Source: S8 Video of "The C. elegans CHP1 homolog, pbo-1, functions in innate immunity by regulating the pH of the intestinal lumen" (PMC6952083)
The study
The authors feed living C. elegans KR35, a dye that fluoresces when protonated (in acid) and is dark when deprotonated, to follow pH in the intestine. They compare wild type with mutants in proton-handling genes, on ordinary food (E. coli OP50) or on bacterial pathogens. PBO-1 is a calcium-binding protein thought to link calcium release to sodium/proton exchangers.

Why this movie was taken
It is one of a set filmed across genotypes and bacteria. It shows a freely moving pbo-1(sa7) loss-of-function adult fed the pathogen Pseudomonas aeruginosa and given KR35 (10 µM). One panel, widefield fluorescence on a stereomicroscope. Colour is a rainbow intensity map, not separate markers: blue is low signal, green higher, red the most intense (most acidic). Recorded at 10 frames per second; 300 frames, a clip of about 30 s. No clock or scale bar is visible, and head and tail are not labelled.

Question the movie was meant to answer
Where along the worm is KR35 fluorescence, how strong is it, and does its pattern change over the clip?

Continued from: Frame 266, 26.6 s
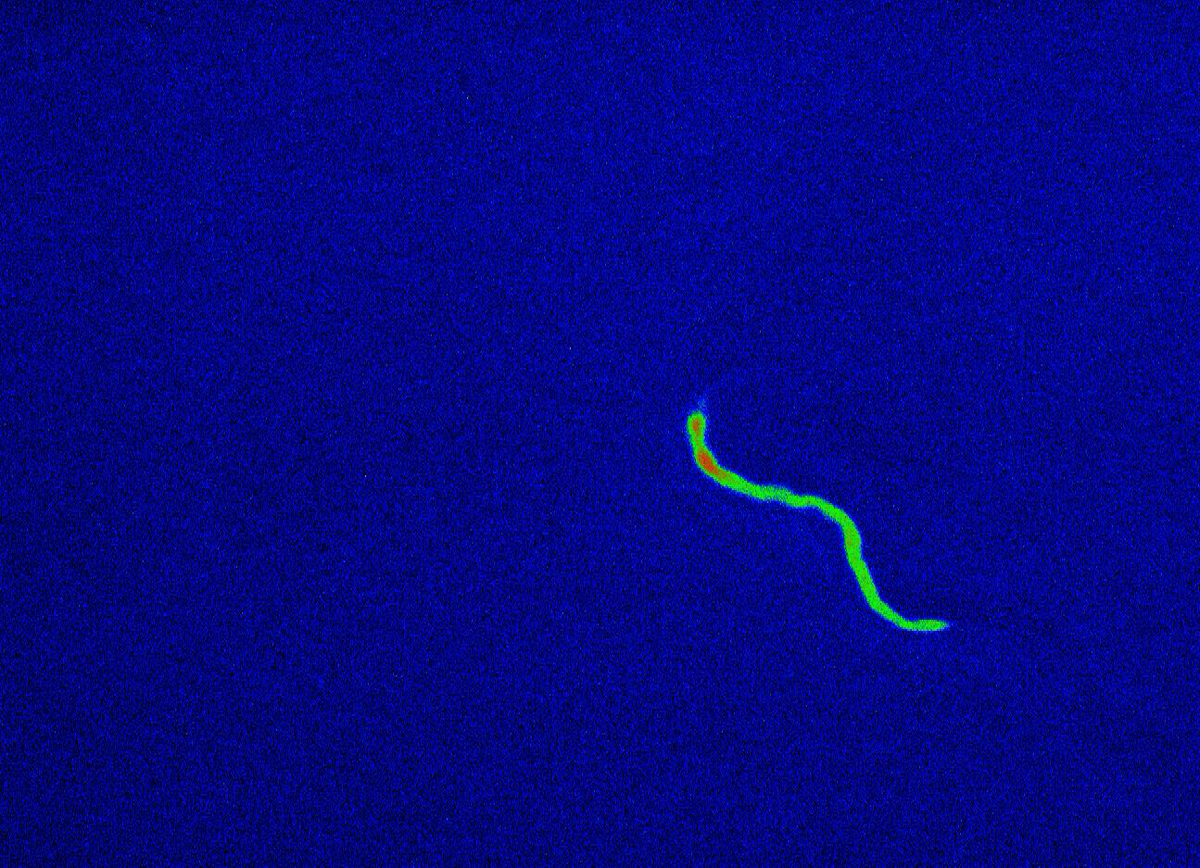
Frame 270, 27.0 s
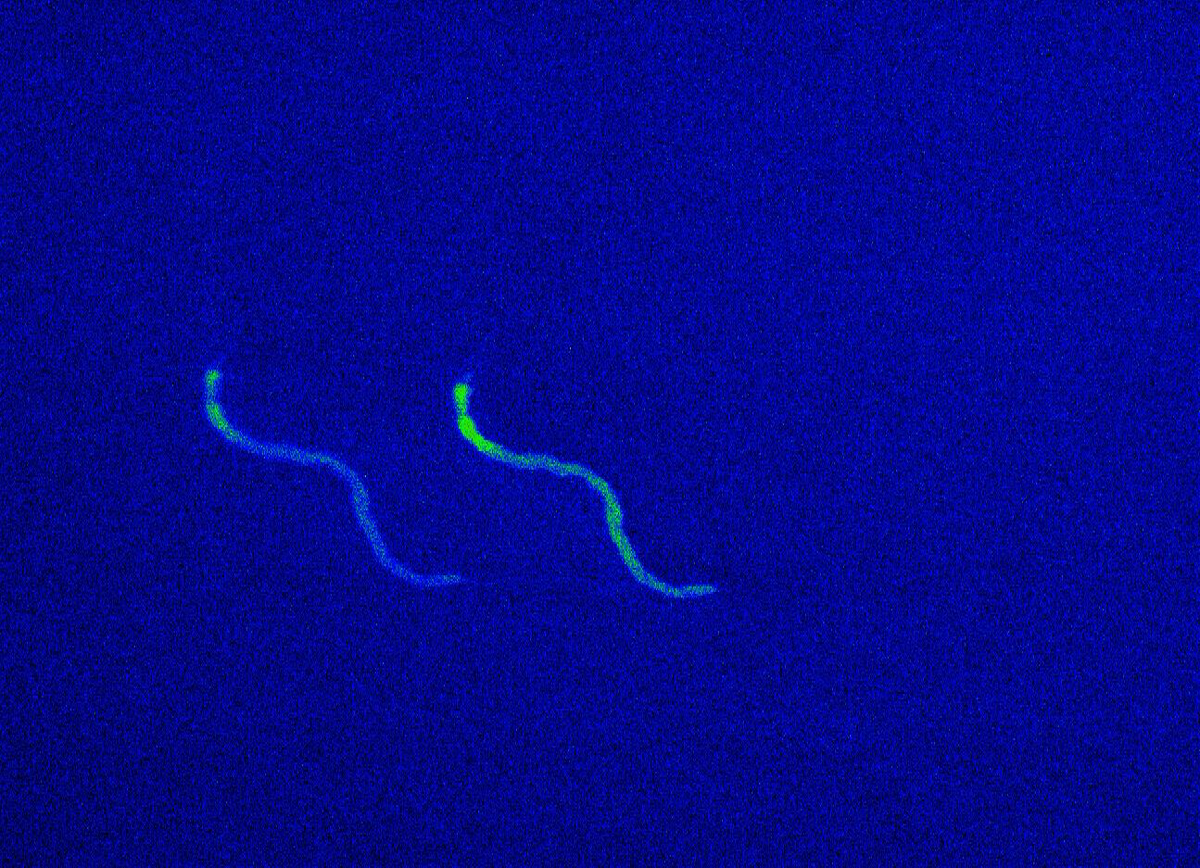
The worm almost stops moving under its own power. Between 26.6 and 26.7 s its gut slips slightly tail-first through the same bends, the last of its backing; after that, its body-wall muscles hold one posture while the plate or stage carries it sideways, toward the head side, in two quick steps.

The lumen has not lost acid. Protonated KR35 is back at full intensity at 26.9 s, between the steps, so the dim paired guts at 26.8 and 27.0 s are one animal whose light is shared between two positions during an exposure. At 27.0 s, both copies keep both anterior stretches clearly above the mid and posterior gut, with a faint rise again in the posterior half. This repeats the relative pattern at lower signal, supporting a real regional difference, though still not separating low pH from more dye. The tiny dye spot just ahead of the gut also persists, and the front stretch keeps the strength it had just regained.

Stained gut length is unchanged and no front travels, so there is no second expulsion or acid wave here.

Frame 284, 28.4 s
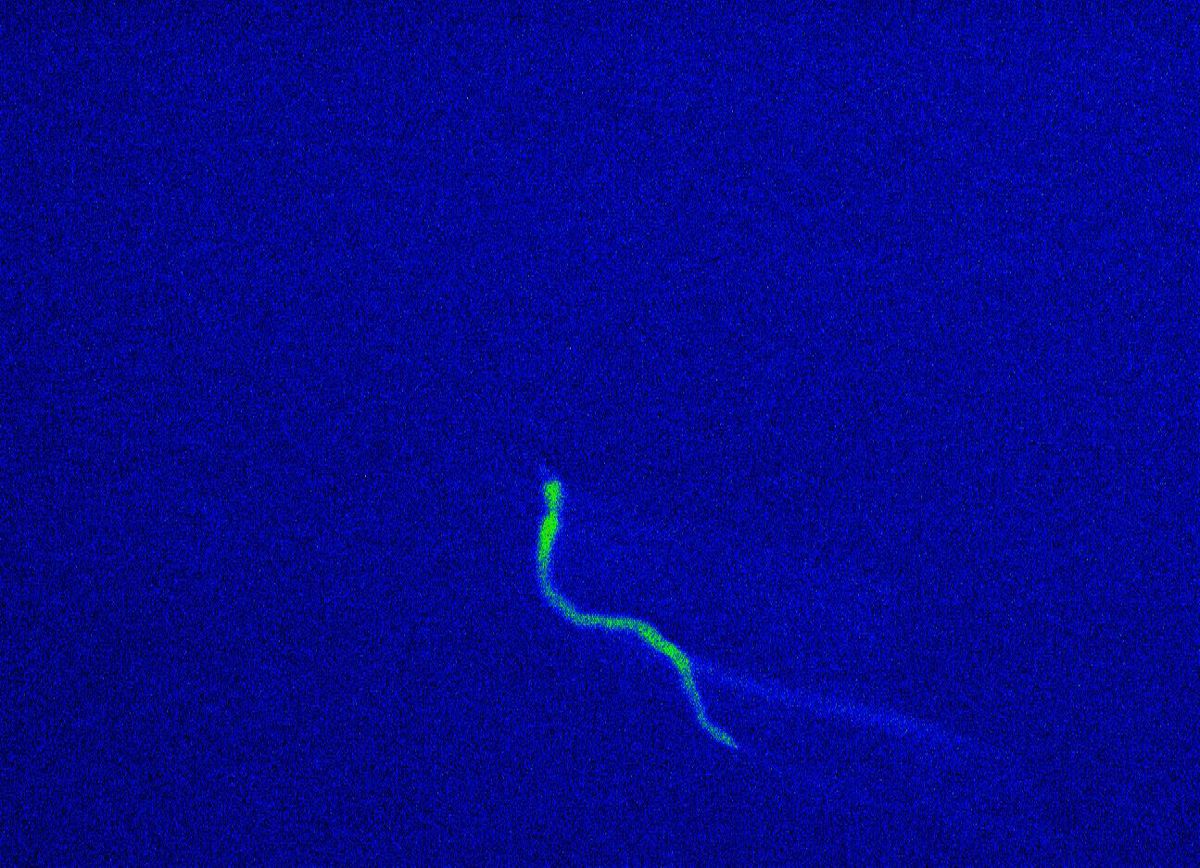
The worm's motor circuit returns to forward crawling. From 27.2 to 27.7 s body-wall muscles pass the bends tailward: the anterior gut lengthens out of its trough while the tail hook straightens. A plate or stage shift then carries the whole worm away by 27.9 s, and its neck muscles curl the front of the gut to one side by 28.2 s. At 28.4 s, after another shift, the front is straight and the trough sits closer to it again. The worm may be starting to back up, though one frame can't establish that.

The rear anterior stretch reaches its highest KR35 signal of the clip from about 27.3 to 28.2 s, on both sides of the plate shift, so position in the field does not explain it. The front stretch is also strong until 27.5 s. The rise is local and does not travel, and the mid-gut hardly changes; more acid, contents packed together or a more favourable tilt could each produce it. The dimming at 28.4 s, with a faint streak behind the gut, is motion blur, not deprotonation. The brighter stretch in the posterior half recurs, although its alignment with the streak may exaggerate it.

Stained gut length is unchanged at 28.4 s. The posterior gut was partly out of view from 27.9 to 28.3 s and can't be judged then.

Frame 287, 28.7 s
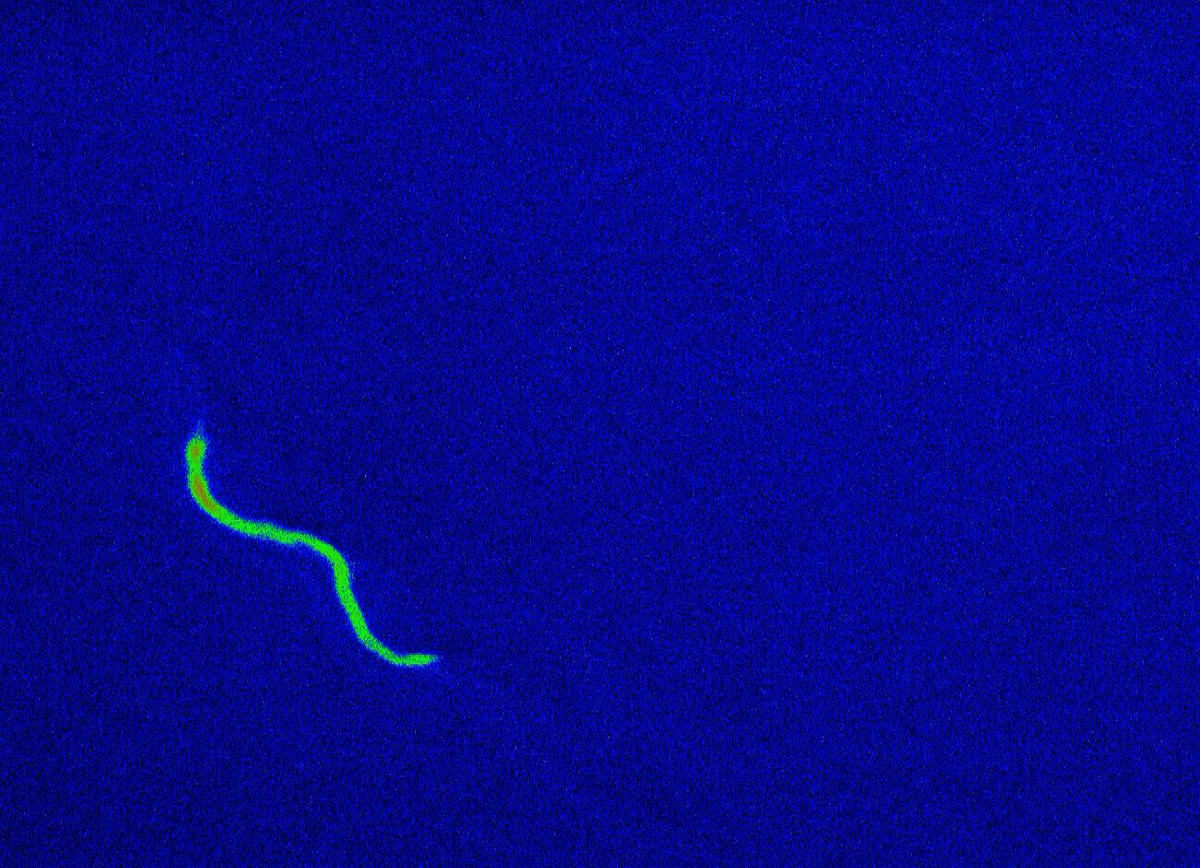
The worm is backing up, as its posture at 28.4 s suggested. From 28.4 to 28.6 s its gut slides tail-first by roughly a tenth of its stained length while the bends stay nearly fixed on the substrate. By 28.7 s the trough sits close behind the front of the gut and the tail curls into a new hook. Bends moving headward fit drive from the backward motor neurons. The jump of nearly one gut length between 28.6 and 28.7 s is separate, far too fast for crawling, so the plate or stage moved.

Protonated KR35 is back near full intensity in the rear stretch at 28.5 s, confirming that the dimming at 28.4 s was motion blur. At 28.7 s, just after the jump, both anterior stretches are duller, too briefly to call deprotonation; residual movement or focus is likelier. They stay above the rest of the gut during backing. The posterior-half stretch barely stands out at 28.7 s, so alignment with the streak probably did exaggerate it at 28.4 s.

The whole gut is in view with its stained length unchanged and no front travelling.

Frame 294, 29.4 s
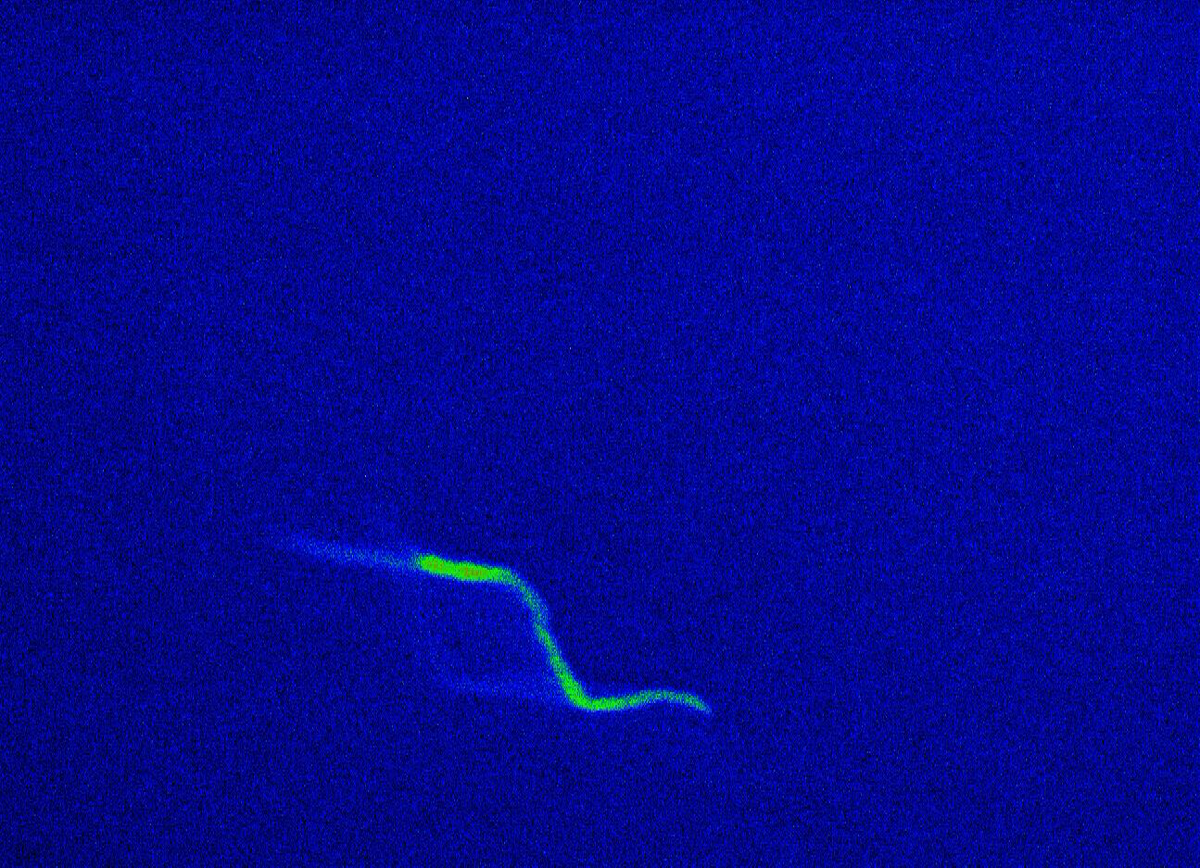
The worm keeps backing up until about 29.2 s. Its gut slides tail-first by roughly one-sixth of its stained length while the rear trough stays nearly fixed on the substrate, and the front bend opens out as it runs off the head end. Continued backward motor drive to the body-wall muscles fits this.

Protonated KR35 strengthens modestly in the rear anterior stretch from 28.8 s and is clear in both by 29.1 s. The rise is within earlier fluctuations and doesn't spread, so tilt or focus could explain it as well as a small pH change. The drop at 29.3 and 29.4 s accompanies another plate or stage shift; the faint streak ahead of the gut is the anterior gut's own smeared light, not dye leaving the lumen.

Stained gut length is steady through 29.2 s, without crumpling. With the clip nearly over, a standing, anterior-biased pattern fits best, and it has outlasted the probable expulsion near 14.6 s. The clip is still too short to measure the cycle's period, and intensity does not separate low pH from retained dye.

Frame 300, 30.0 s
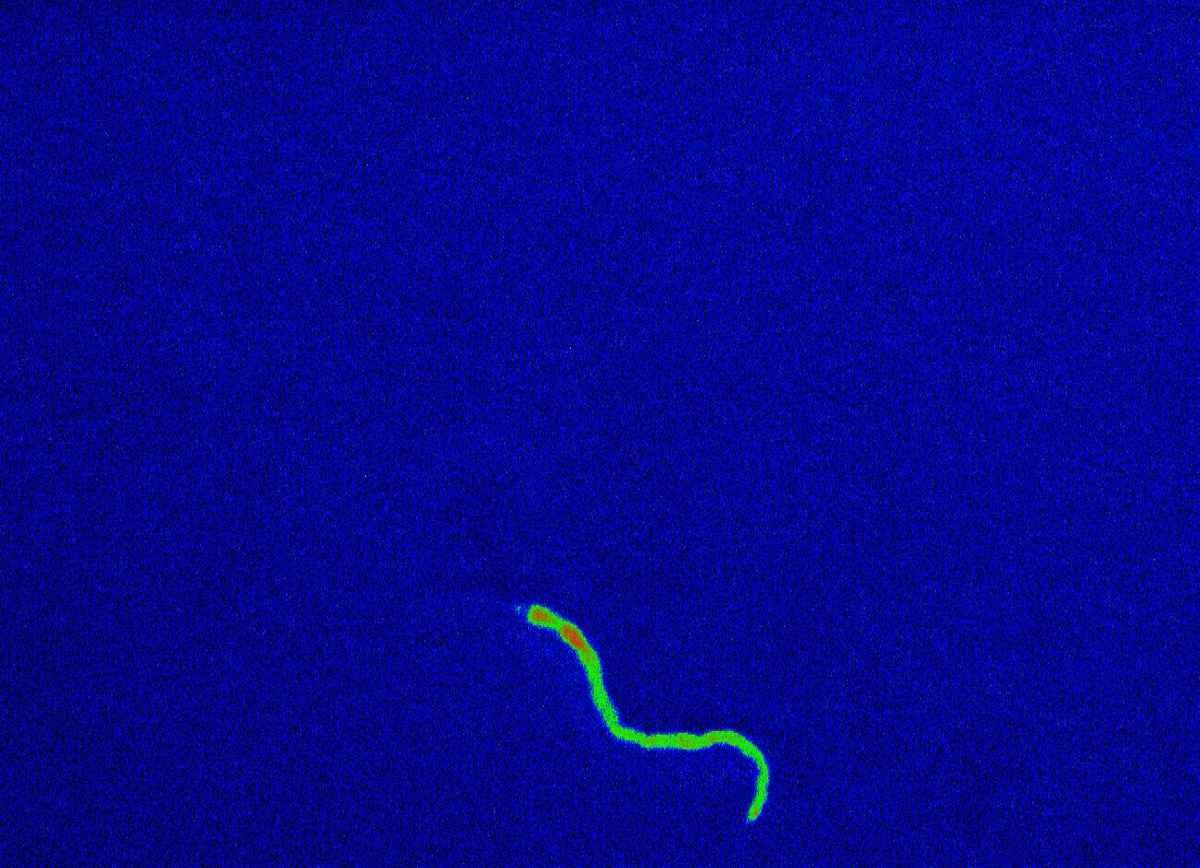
The worm resumes backing after the interruption by the plate or stage shift. From 29.5 to 29.9 s its gut slides tail-first through the bends and the tail curls into a deepening hook, so backward motor neurons are probably still driving the body-wall muscles. A jump between 29.6 and 29.7 s, similar at every point, adds another plate or stage shift. The worm nearly pauses over the last 0.1 s.

Protonated KR35 is back near full intensity by 29.5 s, so the dimness at 29.4 s was motion blur. At the end it is strongest in the rear anterior stretch, next in the front one, with a weaker gap between and moderate signal through the posterior gut, as at the start. Stained length is unchanged and no acid front has travelled.

Without PBO-1, on *P. aeruginosa*, this worm therefore keeps an anterior-biased pattern for 30 s, even across a probable expulsion near 14.6 s. Wild type on the same pathogen, in a companion movie, rests with a brighter posterior gut and lights the anterior only briefly. Low pH and retained dye remain unseparated here, and one event cannot give a cycle period.

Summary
The *C. elegans* gut epithelium moves protons across its membranes to acidify the lumen. In wild type, other work shows calcium waves driving rhythmic proton movements and defecation about every 50 s. In this pbo-1 mutant on *P. aeruginosa*, protonated KR35 filled nearly the whole gut throughout. Two stretches at the probable anterior end were usually strongest, the rear one most consistently, with moderate signal behind.

At 14.4–14.8 s the posterior gut crumpled and a small spot of dye appeared behind its end, probably an expulsion, while the front stretch dimmed. No clear posterior contraction preceded it and no acid front travelled. The front stretch stayed weaker until about 26 s, then recovered.

Body-wall muscles drove forward crawling for most of the first 22 s, with an undulation lasting about 2 to 2.4 s. The worm backed briefly near 3 s, then at 23.0–23.8 s, 25.8–26.7 s and from 28.4 s. Plate or stage shifts also moved it passively, and the sudden dim or doubled guts (11.8, 21.4, 21.7 s) were motion blur.

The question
Location and relative strength are clear: KR35 fluoresces along nearly the whole gut, most intensely in two anterior stretches with a weaker gap between, as at 0.0, 10.7, 26.6 and 30.0 s. The overall pattern is stable, with a lasting but reversible weakening of the front stretch and no travelling front, even when the gut probably emptied. This fits other reports that pbo-1 mutants keep calcium rhythm and cycle length but lose the luminal proton wave (PMC9374441). Anterior identity is inferred from crawling, the faint sweeping head extension and the expulsion at the opposite end.

Companion movies support a genotype effect: wild type rests with a posterior signal and brightens anteriorly for seconds, on OP50 and *P. aeruginosa*, whereas pbo-1 stays anterior-bright on OP50 and *E. faecalis*. Each shows one worm, with different signal levels. Intensity isn't calibrated, so low pH cannot be separated from more dye or a thicker lumen.

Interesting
1. The probable expulsion (14.6 s) came without an acid wave, so the motor output may be separable from luminal proton flow. I'm fairly confident of the event, which lasts a few frames; the front-stretch change could be an anterior contraction or head tilt. Filming several cycles in transmitted light with a gut calcium reporter would test this.

2. The front stretch stayed weak for about 12 s afterwards while its rear neighbour stayed strong (14.4–26 s). Lost contents, refilling by the pharynx, a pH change or focus could explain it. Confidence in the cause is low. Ratiometric pH imaging with a pH-insensitive lumen dye and pumping recorded would distinguish these.

3. Sustained backing was concentrated after 22 s. Plate jolts or excitation light might trigger it, or it may be chance. The backing is fairly certain, its cause is not. Compare more worms, still and moved plates, light doses, and mutants in touch (mec-4) or light sensing (lite-1).

